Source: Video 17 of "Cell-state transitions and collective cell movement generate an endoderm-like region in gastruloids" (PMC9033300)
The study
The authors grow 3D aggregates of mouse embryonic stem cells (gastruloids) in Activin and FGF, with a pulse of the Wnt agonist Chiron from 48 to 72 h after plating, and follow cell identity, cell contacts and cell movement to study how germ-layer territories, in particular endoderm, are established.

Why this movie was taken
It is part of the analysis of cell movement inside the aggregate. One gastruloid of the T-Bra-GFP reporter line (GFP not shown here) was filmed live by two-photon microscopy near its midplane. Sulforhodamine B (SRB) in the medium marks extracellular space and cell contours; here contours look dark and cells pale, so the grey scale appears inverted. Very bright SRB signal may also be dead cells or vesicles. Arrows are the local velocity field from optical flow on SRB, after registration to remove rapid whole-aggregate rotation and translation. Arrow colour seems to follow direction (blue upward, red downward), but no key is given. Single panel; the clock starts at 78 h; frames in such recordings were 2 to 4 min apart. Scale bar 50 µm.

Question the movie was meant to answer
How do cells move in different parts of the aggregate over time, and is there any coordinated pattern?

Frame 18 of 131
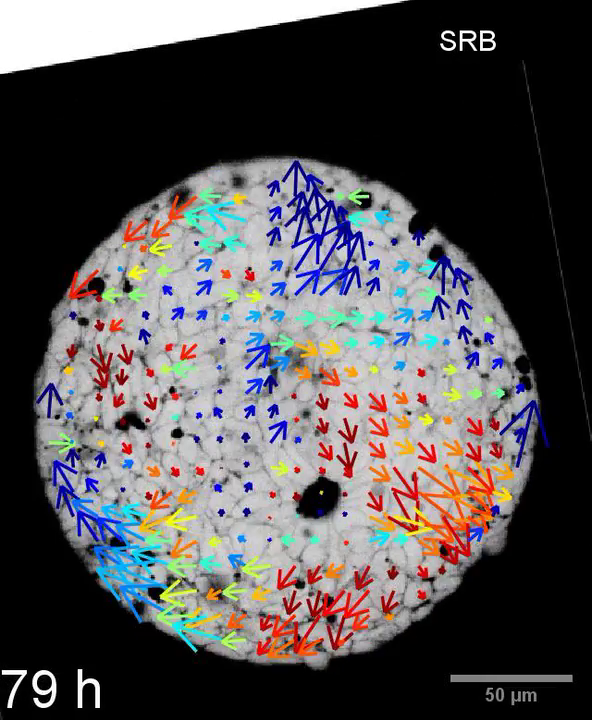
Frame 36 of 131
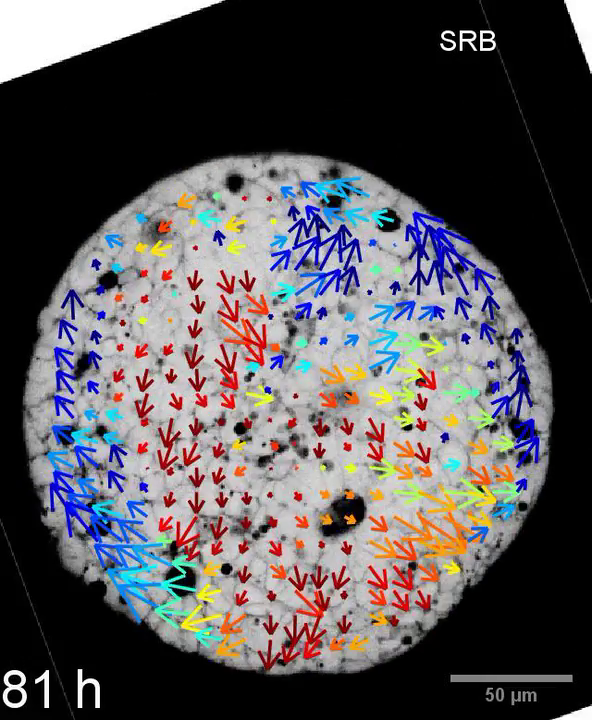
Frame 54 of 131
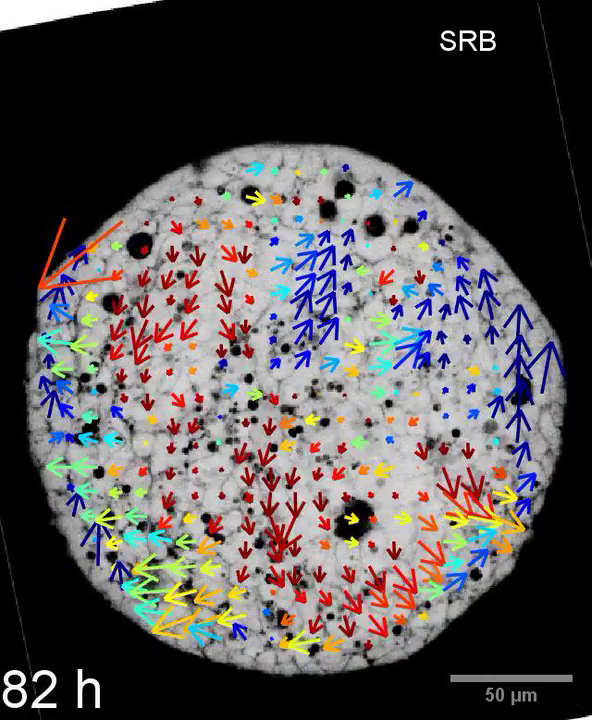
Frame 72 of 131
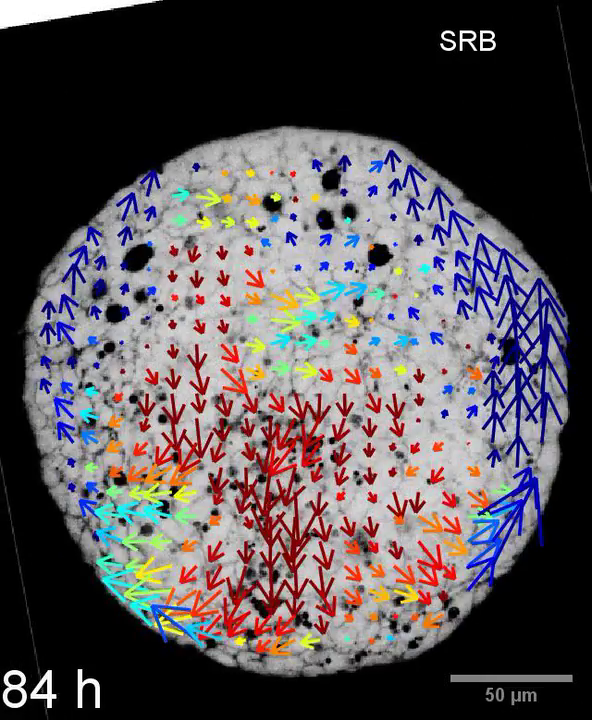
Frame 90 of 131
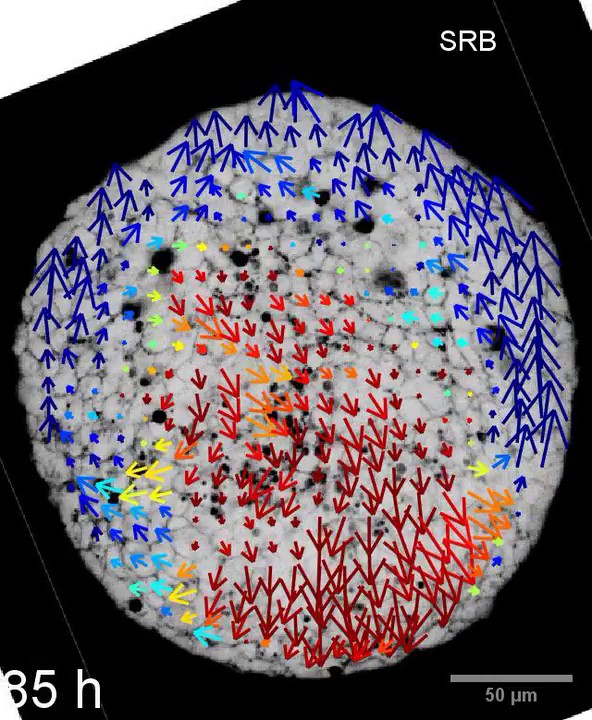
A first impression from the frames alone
An SRB-filled body that starts near the surface is progressively buried as the cap grows past it. Seen: one large SRB-filled body can be followed through most sampled close-ups. Around frames 22-26 it lies roughly 10 µm under the upper-right margin. It then moves steadily inward while the outline above it advances, lies several tens of µm deep by frames 85-90, and fades. Several other bodies near the cap margin in frames 36-48 also lie well below the dome by frames 96-108, at about the level of the slow zone. Inference: the outward-moving cap may not be one block pushed from below. It may be built up at its surface by cells arriving from the flanks, so the slow zone with loosening seams could include the buried former margin. The fading could be engulfment of a dead cell, resealing of a fluid pocket, or exit from the plane. The notes treat these bodies as debris retained by slow flow, not as depth markers.

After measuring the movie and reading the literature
Surface debris becomes buried at gastruloid's rear
In three polarizing mouse gastruloids, dye-filled bodies (probably mostly dead cells) near the surface mostly ended up deeper over several hours, and in one of them this happened mainly at the future back end, but whether living surface cells are buried too was not tested.

What could not be shown comes first. Live surface cells were not followed, because dense flow tracers failed. The test of whether the bodies move with the tissue around them is mixed: 2 of 6 agree, in the vertical component only, and the reported body itself does not. No unpulsed SRB movie exists among those listed. The mechanism is therefore inference.

The observation itself holds. Video 17 has only 44 distinct images, yet the body can be followed from 3-9 um deep at frames 19-25 to 42 um at frame 70 and 54-60 um at frames 85-91. In Video 12, the arrow-free recording of the same gastruloid, it is at 3-4 um until about frame 61, sitting in a notch open to the medium that closes by about frame 68, and reaches 61 um by frame 221. The first reader's fading is temporary.

Uniform growth does not explain this: relative depth rises from 0.03 to 0.45 by frame 221 while the radius grows 18%. It is also regional in Video 12. Of near-surface track segments, 9 of 12 in the upper half deepen and none shallows, against 1 of 6 in the lower half; over all segments the upper half has 21 of 30 deeper and 5 shallower, the lower half 2 of 16 and 6. Segments may repeat a body, and halves were assigned at track end.

Two other gastruloids agree in direction: 19 of 33 segments deepen in Video 8 (5 shallower), 14 of 19 in Video 13 (1 shallower). In Video 8 some lower segments also deepen, and the upper-half mean is only 8 um, so its larger rise in median depth must partly reflect changes in which bodies are counted.

The source paper describes flow along the flanks to the back and through the centre to the tip. Burial would follow if arriving flank tissue piles up outside earlier periphery, which I put at about 0.5. Sinking or engulfment of dead cells relative to living tissue is a serious rival, at about 0.35. The bodies are probably mostly dead cells.

The nearest opened result is inward carriage of surface microspheres in tumour spheroids (PMC7455028). What remains new is polarized burial at the back of a gastruloid, seen for dead-cell-like bodies only. Photoconversion of live surface cells near 80 h, imaged in 3D with unpulsed controls, would decide.

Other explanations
1. Engulfment or inward sinking of dead cells relative to living tissue, whose surface cells stay at the surface. About 0.35, alone or as main cause. For: bodies 3 and 89 move more than their surroundings; GFP crescent beside body 3, frames 170-210. Against: upper/lower difference in Video 12; outline advance supplies part of the depth. Both processes may combine.
2. Different bodies entering and leaving the plane. About 0.05 for the main case. Against: nearly unbroken track. Methods gives 10 slices at 2 um near the midplane, but which slice or projection is shown is not stated.
3. Roll or tilt of the aggregate. About 0.05. A rigid surface point stays on the outline of any section; a slow change of section could still distort depths.
4. Uniform growth. Excluded as sole cause: relative depth 0.03 to 0.68.
5. New deaths at depth, or loss of shallow bodies. Probably inflates the population medians: Video 8's median rises by about 25 um, but its upper-half tracks deepen by only 8.4 um on average. Cannot explain single tracks.
6. Fading by destruction or resealing at frames 85-90. Not supported: the body reappears.

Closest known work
PMC7455028 (opened, passages) is the nearest: it models the Dorie et al. experiments, in which inert microspheres at the surface of tumour spheroids are carried inward with the cells. Same: surface particles become internal. Differs: radial flow from rim proliferation and core death, no pole.
PMC9033300 (source, passages and Figure 4 opened): same recirculation; no tracking of bodies from surface to interior found.
Left as new: only the polarized burial of surface bodies at the back of gastruloids, with near-surface counts of 23 of 37.
PMC10866519 and PMC12621816 (abstract openings only): gastruloid elongation and core/periphery models; no burial of debris in the openings.
Work on Marangoni-like flows in embryonic organoids is recalled from memory and was not found by search, so it is a lead and not a test; it may cover part of this.

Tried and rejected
Dense optical flow with virtual surface tracers on Video 12: impossible displacements beside some bodies (-121 um) and many tracers ending at or outside the outline, so neither its positive nor its negative values are used. Local template matching: works step by step (median match 0.6-0.73) but gives mixed results, reported in full under best_explanation. Automatic scale-bar reading failed for Video 13, so scales for Videos 8 and 13 are estimates. Population medians: Video 8 13 to 41, then 37 um; Video 13 25 to 59 um, then falling to 40-46 um after frame 281, when the elongated part leaves the field. They mix new bodies with tracked ones and are weaker evidence than tracks.

